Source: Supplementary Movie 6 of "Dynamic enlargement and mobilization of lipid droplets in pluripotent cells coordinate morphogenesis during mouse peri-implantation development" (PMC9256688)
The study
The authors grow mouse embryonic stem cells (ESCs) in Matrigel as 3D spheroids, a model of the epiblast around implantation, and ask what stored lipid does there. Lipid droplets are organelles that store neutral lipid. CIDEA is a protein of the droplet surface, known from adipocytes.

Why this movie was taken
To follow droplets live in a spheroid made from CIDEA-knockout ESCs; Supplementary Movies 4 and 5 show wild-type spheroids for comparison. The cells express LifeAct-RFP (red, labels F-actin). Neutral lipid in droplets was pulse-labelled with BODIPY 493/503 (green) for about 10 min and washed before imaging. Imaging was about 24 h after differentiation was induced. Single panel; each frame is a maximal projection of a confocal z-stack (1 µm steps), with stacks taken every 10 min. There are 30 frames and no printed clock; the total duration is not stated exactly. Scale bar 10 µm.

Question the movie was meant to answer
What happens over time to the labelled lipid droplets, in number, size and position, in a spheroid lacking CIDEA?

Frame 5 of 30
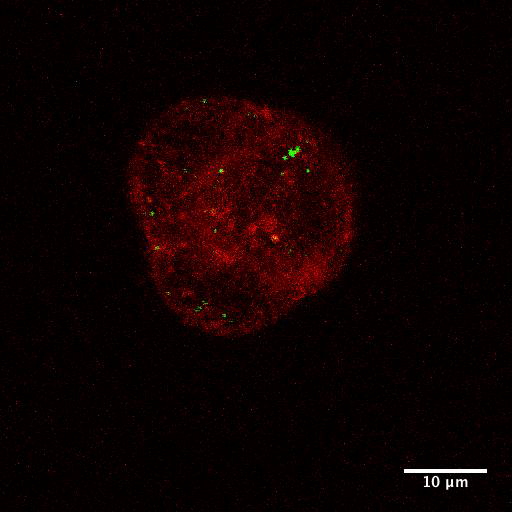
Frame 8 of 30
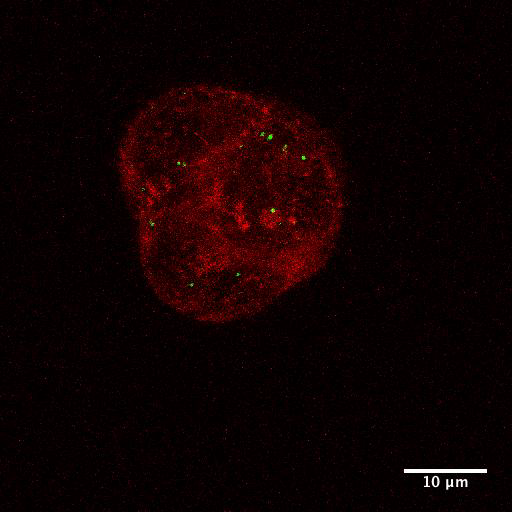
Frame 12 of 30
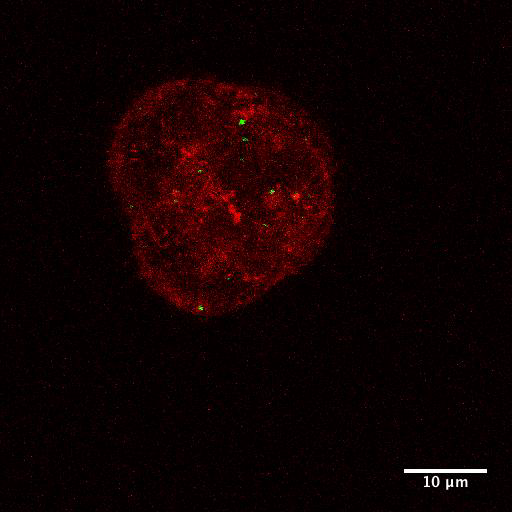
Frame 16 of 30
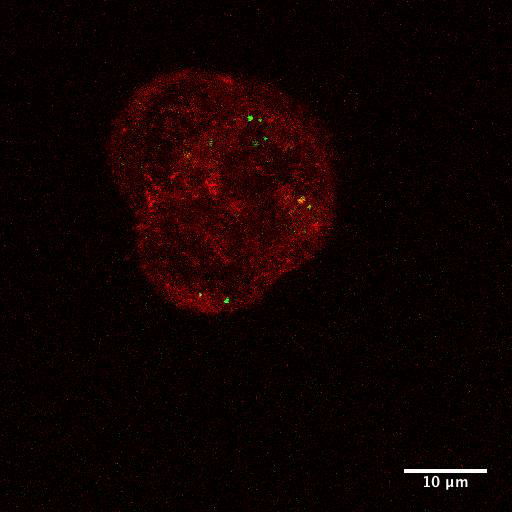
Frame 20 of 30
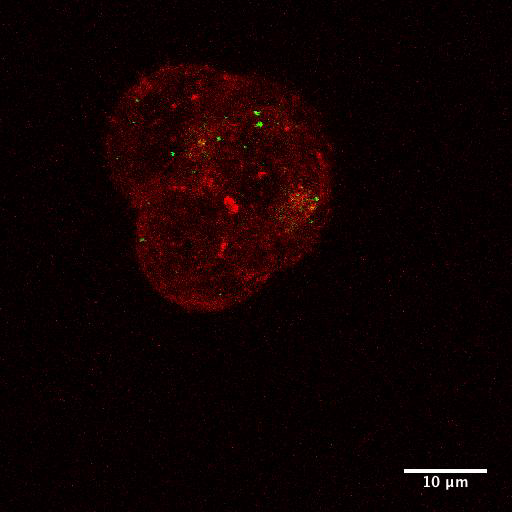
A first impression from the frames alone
One rounded LifeAct body may move several µm from centre to flank, with BODIPY droplets repeatedly on it. Seen: a soft, rounded LifeAct patch 2-3 µm wide lies beside the fixed central actin body in frames 4-14. A similar patch lies progressively farther out in frames 15-20 and on the flank in frames 21-30. Relative to the central body it shifts by roughly 5-6 µm, mostly between frames 14 and 22. BODIPY spots sit on it or at its edge in frames 8, 12, 13 and 14, before the haze is strong, and again in frames 22, 24-26, 28 and 29. In frame 30 the patch is compact and almost free of BODIPY. The notes treat the early patch and the flank patch as separate objects. Inference: this may be one organelle, such as an actin-coated endosome, a lysosome or an engulfed remnant that repeatedly meets droplets, and the haze may arise around it. Continuity is inferred from 10 min steps, and overlap in projection is not contact.

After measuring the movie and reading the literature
A drifting red body beside fat droplets
In one cell of one spheroid lacking CIDEA, a soft round red body about 2-3 µm wide probably shifts several µm outward in roughly 20 minutes and ends up beside a patch of diffuse lipid dye; droplets lie on it in 4 of 11 early frames, somewhat more than chance, but what the body is and whether they touch cannot be told.

What cannot be tested comes first. The movie is a projection of one knockout spheroid, with no lysosome or autophagy marker, so contact, depth and identity are open.

What is seen is one soft red body, mostly 2.2-2.7 µm wide and about twice as bright as its surroundings. An automatic rule finds it in 24 of 27 frames with no second object of its kind nearby. Relative to the stable central actin body it goes from about 3-4 µm away in frames 11-14 to 7-8.4 µm in frames 18-22. That agrees roughly with the reader, but the change was quicker than stated: Fig. 4a's time labels imply about 4 min per frame, matched by eye.

Continuity is likely (about 70%), not proven. It is the nearest link in 8 of 9 steps tested; at the one that matters most, frames 14 to 15, a compact companion spot is nearer (1.65 against 2.35 µm), and the body is faint in 15-17. Part of the shift is probably the cell rolling, as other droplets move about 2.3 µm the same way while the body moves about 5.4 µm.

Droplets lie on the body in 4 of 11 early frames. Moving the whole track elsewhere in the cell matches this in 1% of cases at the tight radius and 4% at the looser one; randomising single spots gives p = 0.085 and 0.043. Three of the four frames are consecutive and may be one droplet, and the frames were picked beforehand, so this is suggestive only. Later overlap cannot be separated from the haze. The haze does not arise around the body: it starts on the flank before the body gets there, and another cell forms one without it. Bleed-through is excluded.

For identity the source paper points both ways. Wild-type spheroids of this age show a rounded lysosome-dye body touching a droplet and a rounded LC3 body holding one. RFP is known to persist in lysosomes. But the knockout lysosome panel at 24 h shows small clustered puncta, not a ball. A true actin structure is as likely.

It is not clearly repeated: 0 of 2 wild-type movies, with a loosely similar junction-linked patch in Movie 4.

Verdict: a real, probably single body in one cell, visible in Fig. 4a but not described in the passages read. What is left as new is small: its existence and probable outward shift. Docking and mechanism are untested.

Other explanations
1) Two objects, the central one fading at 14-17 and a flank one growing: about 30%. For: companion is the nearer predecessor at 14-15; weak signal. Against: compact and soft objects are seen side by side in 15-17, and no second soft object is ever seen.
2) Cell or spheroid roll explains the whole shift: about 20%; part of it: likely. For: upper droplets shift 2.3 µm the same way, outline becomes lobed, two hazes appear in the same period. Against: patch shift is about twice that.
3) Real F-actin structure (actin-coated endosome, pericentrosomal or detached apical actin): about 40% as identity, as likely as a lysosomal body. For: it is a LifeAct signal, and the KO lysosome panel shows no such ball. Against: nothing here separates it from lysosomal RFP.
4) Engulfed remnant or apoptotic fragment: about 15%; no fragmentation seen.
5) Specific droplet docking: about 25%. For: 4 of 11 early frames, 1% of shifted tracks do as well at 1.2 µm. Against: p = 0.085 in the spot test, possibly two events, frames chosen beforehand, late overlap inseparable from haze.
6) Bleed-through: excluded.

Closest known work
PMC9256688 (source, opened) is nearest: droplets touching a rounded LysoTracker body and engulfed in an LC3 body in WT 24 h spheroids. Same system and stage; differs in being WT stills with organelle markers. What is left as new: only that a LifeAct-positive rounded body exists in one KO cell and probably shifts outward. PMC9385206 (opened): RFP resists lysosomal proteolysis and accumulates there; other cells and reporter. Abstracts only, not opened: PMC11124685, PMC12642657 (endolysosome uptake of droplets), PMC6028553, PMC5450189 (actin on endosomes/lysosomes). Searches covered open titles and abstracts only.

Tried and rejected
Red-to-green crosstalk (rejected). Repeated frames (none). Whole-frame drift as sole cause (rejected). Whole-cell randomisation as proof of docking after frame 18 (rejected: haze supplies the spots). Automatic nucleus tracking (failed). Automatic companion tracking (unreliable). Patch in frames 1-3 and central body before frame 11: not reliable. Earlier wording that overlap is 'barely' above chance was revised after the track-shift test; the lysosome probability was lowered after Supp. Fig. 6f. Literature searches found no LifeAct body like this.

